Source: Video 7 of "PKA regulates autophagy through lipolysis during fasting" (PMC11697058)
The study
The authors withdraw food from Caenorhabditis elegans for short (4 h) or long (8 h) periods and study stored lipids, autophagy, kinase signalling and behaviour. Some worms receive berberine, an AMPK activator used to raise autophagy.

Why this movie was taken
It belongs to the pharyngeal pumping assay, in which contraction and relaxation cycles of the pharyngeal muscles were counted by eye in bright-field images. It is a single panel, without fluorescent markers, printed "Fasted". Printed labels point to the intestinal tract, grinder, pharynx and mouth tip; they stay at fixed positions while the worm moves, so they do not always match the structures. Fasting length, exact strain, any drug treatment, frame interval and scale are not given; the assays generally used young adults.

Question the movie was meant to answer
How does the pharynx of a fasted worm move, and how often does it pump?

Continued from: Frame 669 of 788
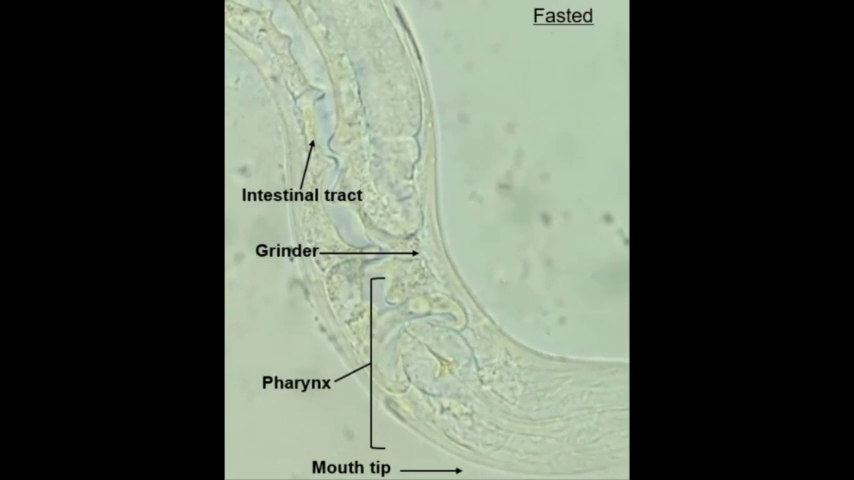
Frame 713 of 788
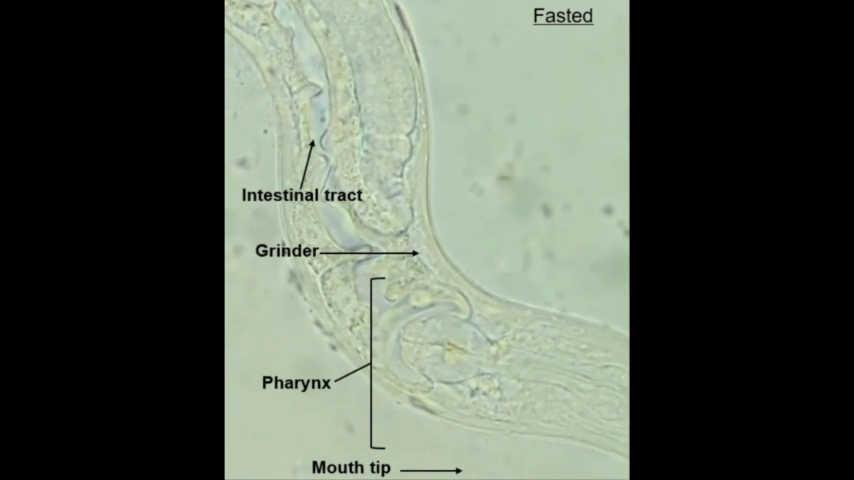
The worm passes its neck bend backward onto the pharynx. The curve tightens beside the terminal bulb while the tissue ahead straightens and begins to angle the other way, mostly from mid-interval on. Body-wall muscle on the concave side is probably shortening further back as the muscle in front relaxes, the same order as in the earlier backward-moving bend.

The bulb turns with the neck: the line running rearward from the grinder swings toward the new neck axis. As it turns, the clear crescent broadens around the convex side of its rear, while the hooked fold on the concave side opens into a smoother arc and its slit narrows. Fluid is probably shifting from the compressed side to the released side, though roll could contribute.

The dark particle becomes sharp again near the rear fold around frame 697 and drifts headward, fitting an earlier focus loss. The terminal bulb rests until late, then probably strokes twice in quick succession: the grinder smears for one sampled frame at 701 and turns compact and hazy at 711–713, where the interval ends. The bulb's margin stays defined at both moments, so plate movement explains the haze better than defocus. These are the most closely spaced strokes so far.

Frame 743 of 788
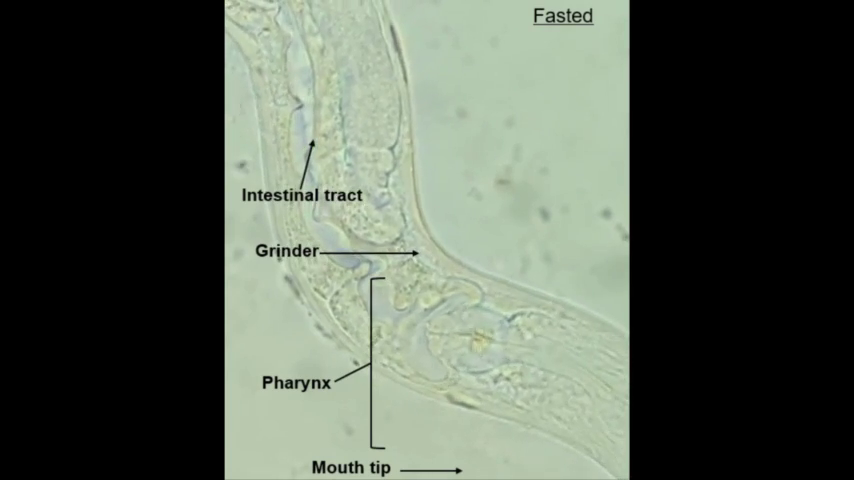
The worm passes its neck bend further back along the trunk and starts curling its head the opposite way, making the neck S-shaped again. Body-wall muscle on the formerly convex side of the head is probably shortening now, while the earlier bend settles beside the probable gonad tip, behind the pharynx.

The terminal bulb advances more than the intestine, relieving the compression at their junction: the hooked fold opens out and the crescent behind the bulb widens into a chamber. Further back, the inward bulges that made the lumen winding flatten steadily, leaving a straighter channel, as expected if a soft gut is pulled lengthwise. The dark particle drifts headward toward this stretch and disappears among its folds; a dark streak further along late on may be the same particle, suggesting that fluid is drawn toward the reopening chamber.

The grinder plates return to a tripod by frame 715, ending the previous stroke, and then rest while the bulb is carried forward. They turn compact and hazy again at 743 with the bulb's outline unchanged, so a new stroke is beginning about 30 frames after the last.

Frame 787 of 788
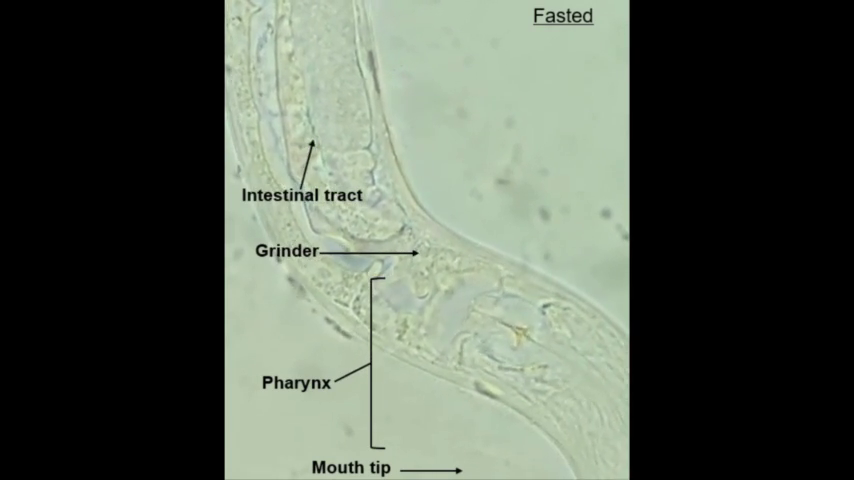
The worm deepens its S-bend and stretches the front of its gut. Its head curls further toward the newly concave side, probably as body-wall muscle there keeps shortening, while the trunk behind the gonad tip swings the other way. The terminal bulb is carried headward away from the gonad tip, which hardly advances. The junction lengthens: its hooked fold disappears, and the chamber behind the bulb broadens. The sharp inward wall fold further back flattens mainly in the first half, leaving a smooth, open channel. The winding was therefore probably slack in a soft gut, though slight roll or defocus may hide some folds. The dark particle can no longer be followed.

The terminal bulb keeps pumping as it is carried along. The grinder reopens to a tripod by frame 747, ending the previous stroke, and turns compact again at 759–761; a weaker, single-frame change at 769 may be another stroke. Across the movie about nineteen clear strokes recur from start to end, mostly 10–80 frames apart, so this fasted worm pumps sparsely and irregularly rather than in one episode. Without the frame interval this cannot be turned into a rate per minute.

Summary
The pharynx is a muscular pump. From other work, its radial muscle opens the lumen, and in the terminal bulb turns the grinder plates that crush food before it passes a valve into the intestine. In this worm, slow body-wall movement and brief pharyngeal strokes went on together. The neck bent, passed bends backward (frames 75–95, 713–743) and formed S-bends (around 349 and 743–787). The terminal bulb first moved headward faster than the intestine, and a clear space opened behind it (9–95). I first leaned toward pseudocoelom, but the valve projecting into the space and its opening into the gut make anterior intestinal lumen more likely. It narrowed (131–187), swelled as the lumen behind it thinned (187–349), nearly emptied as the trunk pushed forward (385–593), then reopened as the junction stretched (713–787). Body movement therefore probably redistributes gut fluid, though roll and focus shifts may exaggerate this. The grinder flipped briefly from tripod to compact star and back throughout the movie. No food visibly crossed the valve.

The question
The movie answers most of this. The fasted pharynx pumps as single, brief strokes: the grinder rests as a drawn-out tripod, turns into a compact star for one or two sampled frames (about 2–4 frames of the file) and returns, inside a bulb of nearly constant outline. I count about nineteen clear strokes in 788 frames: near 16, 57, 192, 225, 277, 308, 329, 348, 380, 412, 476, 552, 586, 608, 641, 701, 712, 744 and 760. Weaker changes near 7, 109, 769 and 783 are uncertain. That is roughly 2.4 strokes per 100 frames, with most gaps between 10 and 80 frames and one of up to 135 (57–192), shorter if the weak change at 109 was a stroke. Strokes shorter than the two-frame sampling could be missed. A rate per minute needs the frame interval, which is unknown. In other work, pumping without food is dominated by long pauses (PMC5296638) and its rate falls by about half soon after food is removed (PMC3659082). The paper's movie labelled "Fed" shows the same plate movement at least nine times in 776 frames, but each lasts longer, about 4–12 frames. The two files may therefore run at different speeds, and with one worm each, no effect of fasting can be judged from them.

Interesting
First, the space behind the bulb opened and closed as bulb and intestine separated or came together (95, 349, 593, 787). The anterior gut may act as a compliant reservoir that absorbs neck movement. I am moderately confident. Ingested fluorescent dextran would show whether the space is lumen, and immobilised worms whether it needs locomotion.

Second, a dark particle in the gut repeatedly reversed direction during a pause in pumping (481–535) and again between strokes (565–577), although one rearward jump coincided with a stroke (605–609). Body movement may mix gut contents largely independently of pumping. In other work, body bending spreads gut contents and the defecation programme drives flow to and fro (PMC9492717), so both are candidates here. Confidence is moderate, because this may not be one particle. Fluorescent beads tracked at high speed, with and without body-wall paralysis and with the tail in view, would test it.

Third, stroke spacing was uneven: strokes came close together at 308–348, 586–608 and 701–760, and rarely at 57–192 and 476–552. The last cluster came as the neck bend moved back and the head reversed its curl. Pumping may be linked to posture or locomotor state, but confidence is low, because the other clusters came with different movements and the gaps may be random. Simultaneous electropharyngeogram and posture recording in many fed and fasted worms would test this.

